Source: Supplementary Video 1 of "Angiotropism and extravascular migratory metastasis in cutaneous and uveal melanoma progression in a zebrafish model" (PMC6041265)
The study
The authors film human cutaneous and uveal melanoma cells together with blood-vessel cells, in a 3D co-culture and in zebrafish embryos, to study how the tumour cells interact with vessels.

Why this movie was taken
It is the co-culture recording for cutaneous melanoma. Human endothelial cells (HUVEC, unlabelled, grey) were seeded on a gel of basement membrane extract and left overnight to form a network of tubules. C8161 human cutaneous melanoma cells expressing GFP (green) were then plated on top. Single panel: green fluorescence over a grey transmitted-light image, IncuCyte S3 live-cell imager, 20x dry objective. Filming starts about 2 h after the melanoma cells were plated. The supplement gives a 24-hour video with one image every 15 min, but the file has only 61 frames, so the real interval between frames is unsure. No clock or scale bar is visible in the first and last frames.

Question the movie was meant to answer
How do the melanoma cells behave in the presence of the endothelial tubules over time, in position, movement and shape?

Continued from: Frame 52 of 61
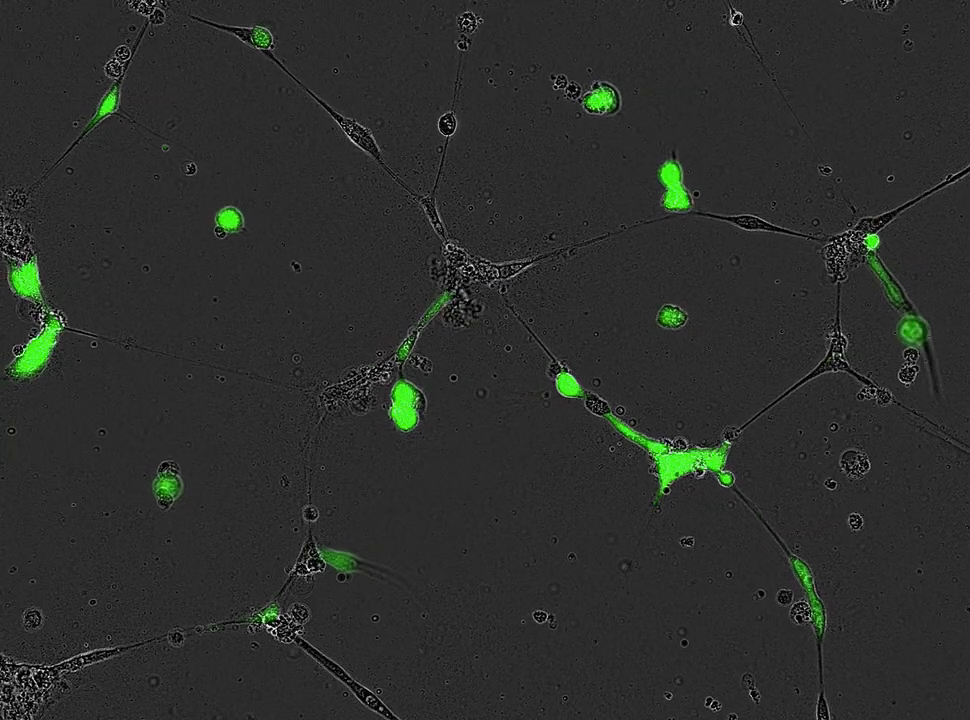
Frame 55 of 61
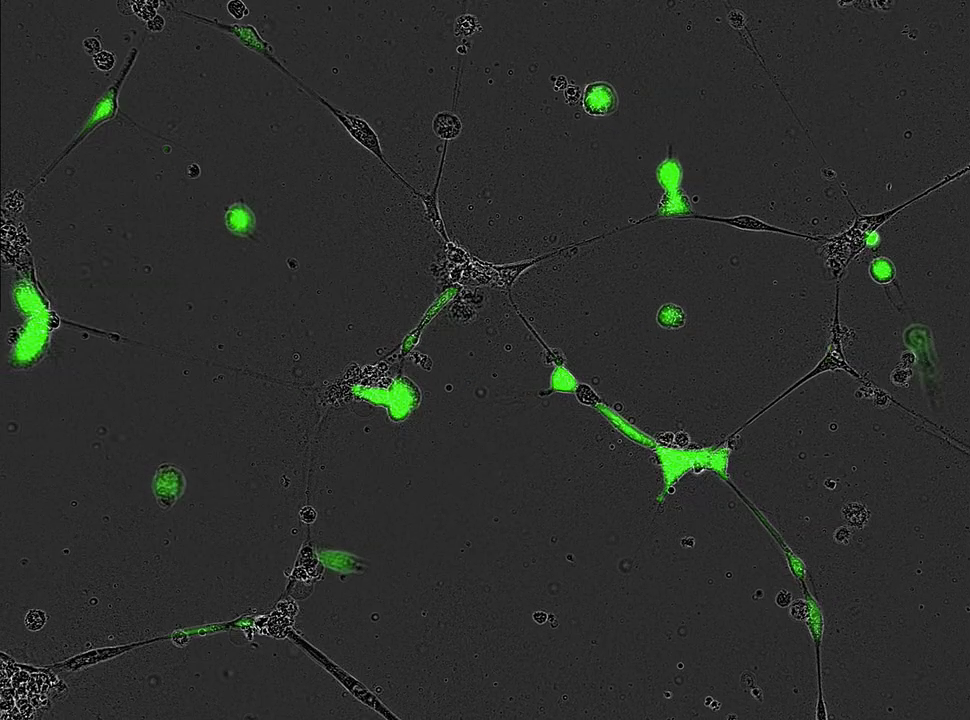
C8161 cells now strengthen their hold on the cords while a chain anchored partly on open gel gives way. Beneath the left-central node, the rounded melanoma group moves onto endothelium that had already blebbed and pushes a broad process through it. At the lower-left junction, the cell that had contracted re-extends along the cord. On the upper-left cord, the endothelial cell beside a round melanoma cell collapses into blebs, and the melanoma cell then flattens into a spindle along the cord, another gain where endothelium fails.

On the isolated cord, the long melanoma body narrows in the middle and resolves into two cells. The upper sends a GFP-positive process toward the lower central node, where the rounded cell flattens, so melanoma itself now forms much of that bridge. Aligned, tensioned cords and remnants probably favour such elongation.

Under the right node, by contrast, the stretched cell rounds close to the node and separates from its outer partner, which fades, perhaps partly through defocus. Tension probably outlasted adhesion there.

These shifts cluster in one step, so another recording gap is possible. One endothelial cell above the central node rounds without visible melanoma contact, so contact is not essential for loss. Isolated melanoma cells stay round.

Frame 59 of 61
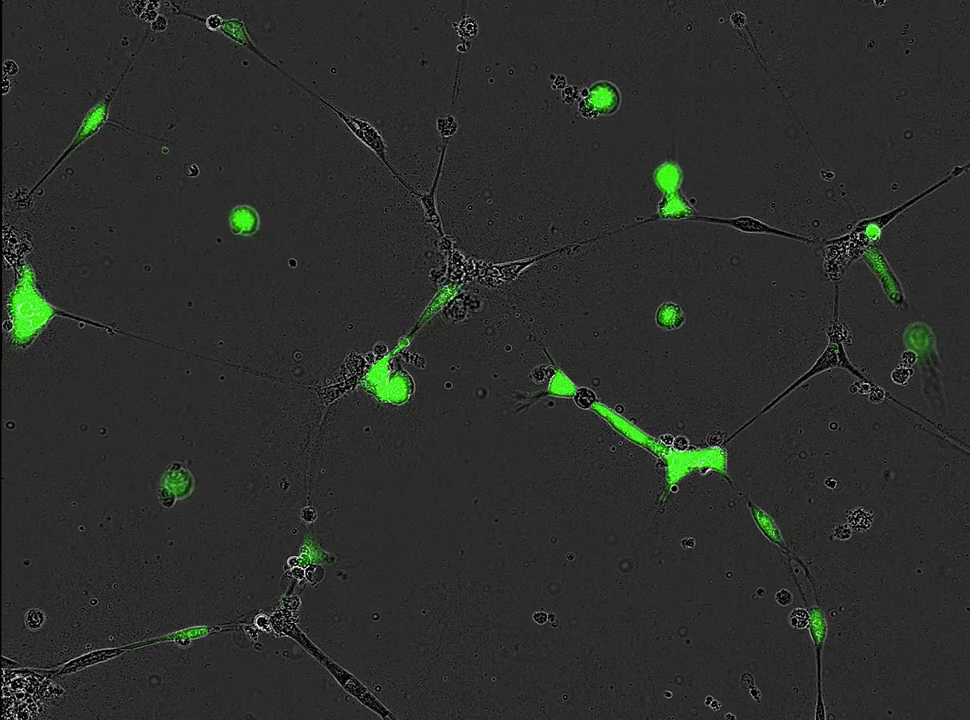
C8161 cells are joining one another along cord routes where endothelium is thinning, yet the links still break under load. At the left-hand node, the two flanking melanoma cells close into one broad, angular mass at the base of the cord, filling the collapsed endothelial cell's place. At the left-central node, the group swings its process out of the blebbed endothelium toward the climbing melanoma cell, so a nearly continuous GFP-positive chain now reaches the central node.

The newcomer's tether to the central node, by contrast, snaps early. The cell rounds, then re-spreads with a short tip and fine side processes, which suggests released tension followed by fresh adhesion. On the isolated cord, the spindle hauls its body toward the lower central node but then shortens, leaving thin threads on both sides, so the melanoma bridge I described was temporary.

Under the right node, the rounded cell re-elongates and nearly reaches the node-bound GFP cell, so its rounding was reversible. Isolated cells stay round.

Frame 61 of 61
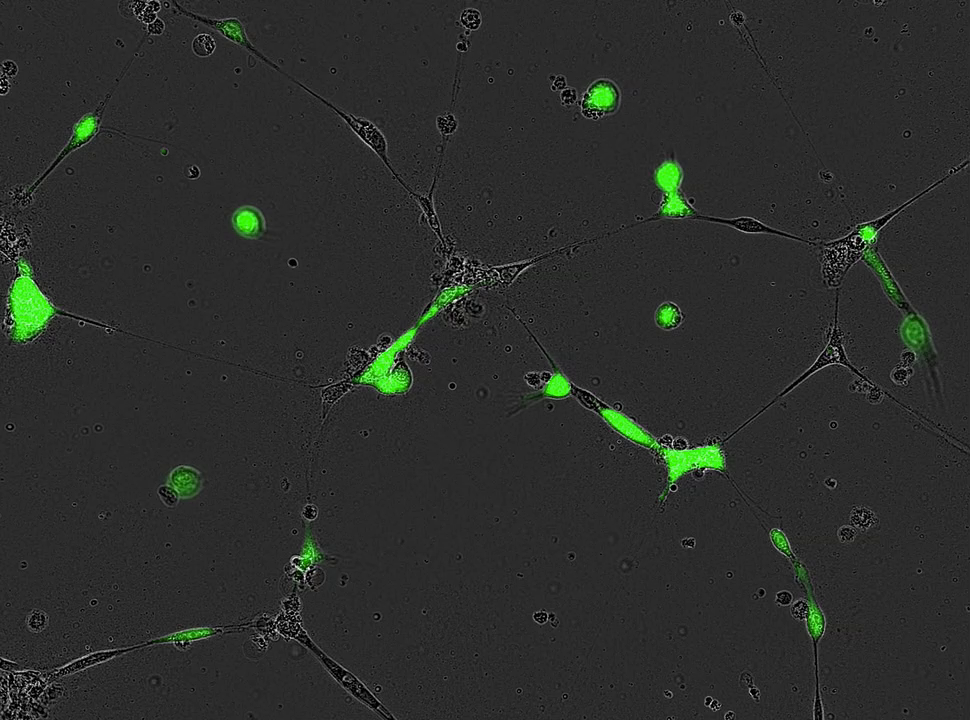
C8161 cells end the movie by joining into longer chains along the cords. At the left-central node, the group pushes a broad process up to the climbing melanoma cell, closing the last gap to the central node. Under the right node, the re-elongated cell links the node-bound cell to its outer partner again. On the isolated cord, the spindle retreats from the lower central node while the lower cell reaches up to meet it, so melanoma–melanoma contact replaces the node bridge.

Above that node, the newcomer rapidly regrows a fine process toward the central node. The melanoma arm, which now looks like a separate spindle cell, shortens, and the rounded endothelial cell spreads into the space; its compaction was reversible.

Overall, cells on cords elongate and exchange places, while isolated ones stay round. Adhesive, tensed tracks probably guide them, but without a HUVEC-only control, melanoma's role in network regression remains open.

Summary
HUVEC form a tensioned network on the gel, and C8161 cells progressively join it. Frame numbers are not an even clock. The study's two uveal films have 95 images each, as 24 h at 15 min requires; this file has 61, and the step from frame 30 to 31 carries about six ordinary steps' worth of change. Images are probably missing, and the whole spans somewhere between 15 and 24 h.

At frame 1, most melanoma cells lie singly or in small clusters on bare gel, rounded or slightly spread. By frames 5–17, endothelial and melanoma processes meet, and melanoma chains reach nodes. Around frames 24–31, endothelial cells bleb and links thin, while melanoma cells spread over a failing node and along its cords. Through frames 37–52, they attach a process, haul in the body, retract and re-extend, exchanging cord positions with endothelium. By frame 61, they form chains along several thinned cords, while four isolated cells remain round. Adhesion and actomyosin traction probably drive this, but neither was measured.

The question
The movie answers the descriptive question clearly, though only for one field. C8161 cells shift from bare gel to nodes and cords: roughly half of GFP bodies lie within half a cell width of endothelium at the start, and about 85% from frame 36 on. They move both singly and as chains, with frequent reversals. On cords many elongate into spindles or send out thin arms (frames 40, 52 and 61); a few compact there, and cells away from the network end up round, after moving only a few cell widths at most.

The mechanism is answered only partly. The frames cannot separate chemical attraction, matrix tension, direct adhesion and capture by endothelial protrusions. Nor can they show whether melanoma cells lie outside, within or in place of the tubules, or whether they cause regression.

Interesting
1. Melanoma cells often fill places where endothelium has blebbed (lower central and upper-left nodes by frame 31; left-hand node and upper-left cord, frames 52–55). They may exploit vacated matrix or promote the loss. HUVEC tubes on Matrigel disintegrate after about 24 h anyway (PMC9600603), and some cells here round without visible contact. Yet the two uveal co-cultures, though they also thin, keep more continuous cords with fewer blebs. These are single fields, not HUVEC-only controls, so causation stays unsure. Such controls, C8161-conditioned medium, a caspase reporter and caspase inhibition would help.

2. Isolated C8161 cells become rounder than at the start, when several had points or ruffles (frames 1 and 61). Soft gel alone may not sustain spreading, whereas taut cords do. I am fairly confident of the shapes, less of the reason. One such cell turned oval around docked dead-cell fragments, then rounded again (frames 32–54), probably by engulfing them. Test with aligned or stiffened gels without HUVEC, decellularised cords and traction microscopy.

3. Melanoma cells join each other into bridges that break and re-form (frames 40, 52 and 61), so they may help keep cords mechanically connected as endothelium fails. Linkage is visible; load-bearing is a guess. They may also draw on their own network-forming ability: C918, which shares its genetic profile with C8161 (PMC8264799), forms such networks on collagen without endothelium (PMC2743660). Plate C8161 alone at this density, laser-cut the bridges and measure recoil, block melanoma adhesion molecules, and label HUVEC membranes to reveal hidden endothelial threads.

